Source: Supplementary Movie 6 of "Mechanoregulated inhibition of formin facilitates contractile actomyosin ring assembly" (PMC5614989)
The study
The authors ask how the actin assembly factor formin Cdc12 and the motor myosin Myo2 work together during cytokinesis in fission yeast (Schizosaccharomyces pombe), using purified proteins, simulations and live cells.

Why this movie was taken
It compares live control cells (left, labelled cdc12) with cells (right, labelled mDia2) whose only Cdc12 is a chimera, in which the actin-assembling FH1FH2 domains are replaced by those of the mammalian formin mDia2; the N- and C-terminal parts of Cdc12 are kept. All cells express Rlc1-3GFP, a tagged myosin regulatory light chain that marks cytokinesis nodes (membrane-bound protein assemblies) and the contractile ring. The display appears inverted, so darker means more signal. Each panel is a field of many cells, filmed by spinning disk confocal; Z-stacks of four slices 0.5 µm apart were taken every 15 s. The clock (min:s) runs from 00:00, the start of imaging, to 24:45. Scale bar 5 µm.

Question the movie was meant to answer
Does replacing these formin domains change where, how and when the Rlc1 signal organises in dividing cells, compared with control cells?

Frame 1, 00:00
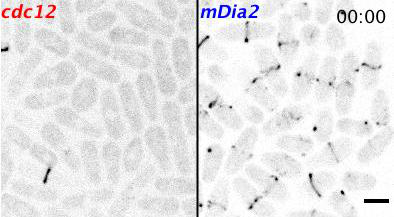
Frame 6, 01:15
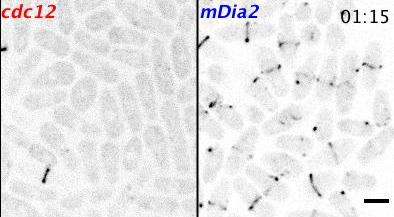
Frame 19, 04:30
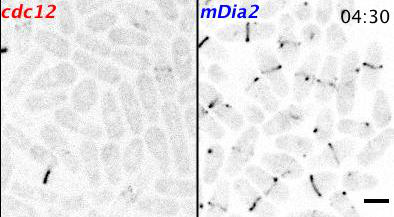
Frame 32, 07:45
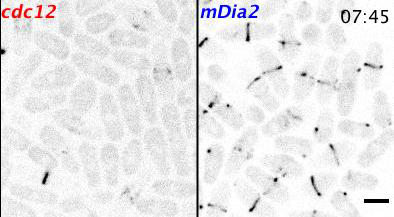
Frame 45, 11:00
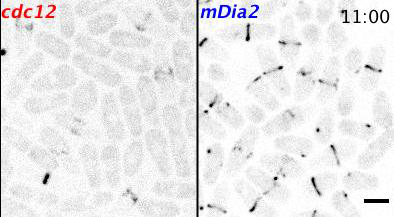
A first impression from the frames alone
A myosin clump runs out along the cell side, then reverses and is reeled in about twice as fast. Seen: the clump moves away along the cell's long axis by 01:15 (about 20 nm/s in the notes), then returns about 2 µm to the strand between 02:15 and 03:00 (about 45 nm/s) and slows. Known: wild-type nodes are pulled together at about 20 nm/s. Inference: the outward leg may be Myo2 pulling on a non-medial longitudinal cable, and the fast return may be recoil when that link broke or capture by a new mDia2-built filament. A dense clump that moves off and returns suggests a tug-of-war between medial and cortical actin, not just weak pulling.

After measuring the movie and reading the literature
One myosin clump leaves its strand and returns
In one yeast cell with a swapped actin-building protein, a dense clump of myosin-marked material slid about 2 µm along the cell side, then crossed to the middle of the forming ring strand and later merged with it; what moved it is unknown.

What could not be tested comes first. The movie has no actin channel, 15 s sampling and a flattened shallow stack, so the cause of this motion cannot be established. Two checks of my preferred cause came out weak.

Fission yeast build their division ring from membrane nodes pulled together by myosin on formin-grown actin. With a formin that does not slow under tension, nodes collapse into clumps. The first reader saw one clump leave and come back.

That motion is real, in one clump of one cell. Between 00:15 and 02:15 it moves about 2.1 µm along the cell edge, within 4 degrees of the cell axis, in two legs with a partial reversal between them. It then crosses to near the cell midline by 03:30. Drift is excluded by nearly still neighbours. Identity is probable, but the biggest step, frames 11-12, coincides with a dimmer, elongated spot.

The description needs two corrections. The clump does not return the way it went: it comes back 43-46 degrees off the axis and ends 1.7 µm from its start. And 'twice as fast' is not robust: outward 21-35 nm/s, return 34-44 nm/s, depending on the window. The paper's own figure for coalescing nodes is 30 nm/s.

The geometry argues against simple recoil. I considered capture by a patch on the strand that doubled in brightness before the return. The heading points within 8-11 degrees of it, but aiming anywhere on the strand would do so 38% of the time; 52 of 298 strand positions show such a doubling at some time; and the patch was fading before the clump arrived. So pulling towards the strand by an ordinary capture event is a reasonable guess, about 45%, and the particular target is not shown. An axial actin cable for the outward leg is plausible from other work but unseen.

The event is rare. Reversals of at least 2 µm occur in 1 of 67 chimera tracks and 0 of 21 control tracks; of at least 1 µm in 4 of 67 and 1 of 21. This shows no link to the mDia2 swap. None of the three annotated mDia2 cells in Movie 7 shows a repeat by eye.

The paper reports clumping, excess actin and delay (Figs 7, 8, Supplementary Fig. 7) but I found no clump trajectories. The spot may also contain GFP-tagged formin. What remains new is a single, clear trajectory: a clump can leave the strand, come back by another route, and in a cell that later forms a continuous ring.

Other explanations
(Outward and return legs can have different causes, so these overlap.) (1) Outward pull along a non-medial longitudinal actin cable: about 35% for the outward leg. For: 3-13 degrees from the axis along the edge; mitotic Cdc12-dependent cables are known. Against: no actin channel, no visible track. (2) Elastic recoil as the return: about 10%. Against: it does not go back to its origin, and it backs up once. (3) Loosely tethered clump moved by cytoplasmic flow or diffusion: about 20%. For: backward steps within both legs, smaller reversals in control tracks, crossing the cell fits an interior route. Against: persistent axial legs. (4) Two objects exchanged between frames 11 and 12: about 12%. For: signal dip, elongated spot, largest step. Against: similar signal on both sides, and the strand focus is visible as a separate object in frames 7-14. (5) Drift or repeated frames: below 2%. (6) Missing z: applies to all; true speeds and the in/out ratio are not reliable.

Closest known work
Nearest: PMC5614989 (source, opened): same strain, same movie, clumping through excess actin. Left as new: one 2.2 µm out-and-across trajectory of a clump. PMC11433389 (opened, passages): connections between nodes must be severed to prevent clumps, and cells without alpha-actinin form Myo2 clumps; same kind of clumping, different mutation, no such trajectory in the passages read. PMC7814194 (opened, passages): Cdc12-dependent mitotic cables that displace nuclei, with For3 dispensable; supports a possible axial track and means the reader's for3 deletion would not remove it; nuclei, not clumps. PMC5344676 and PMC5863765 (opened, passages): ring assembly seen with Rlc1 in a myosin mutant and in spheroplasts; no comparable event found. PMC4932180 (not opened, abstract opening only): rotating myosin clusters in rings. Vavylonis 2008 and Huang 2012 are cited in papers I read but were not found by search, so reversals of ordinary nodes described there could not be checked.

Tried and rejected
Drift: rejected. Recoil to origin: disfavoured by geometry. Robust twofold speed difference: rejected. Capture by the brightened focus as a demonstrated fact: withdrawn after the base-rate tests (38% heading coincidence; 52 of 298 positions double at some time; focus fading before arrival). Chimera-specific reversal: not supported (4 of 67 against 1 of 21 at 1 µm; 1 of 67 against 0 of 21 at 2 µm). With a lower detection threshold the 1 µm counts were at least 6 of 75 and 2 of 21 (only the six largest were listed). The control panel has few bright structures and no equivalent clump, so it is a weak control. Movie 7 tracking: unusable.

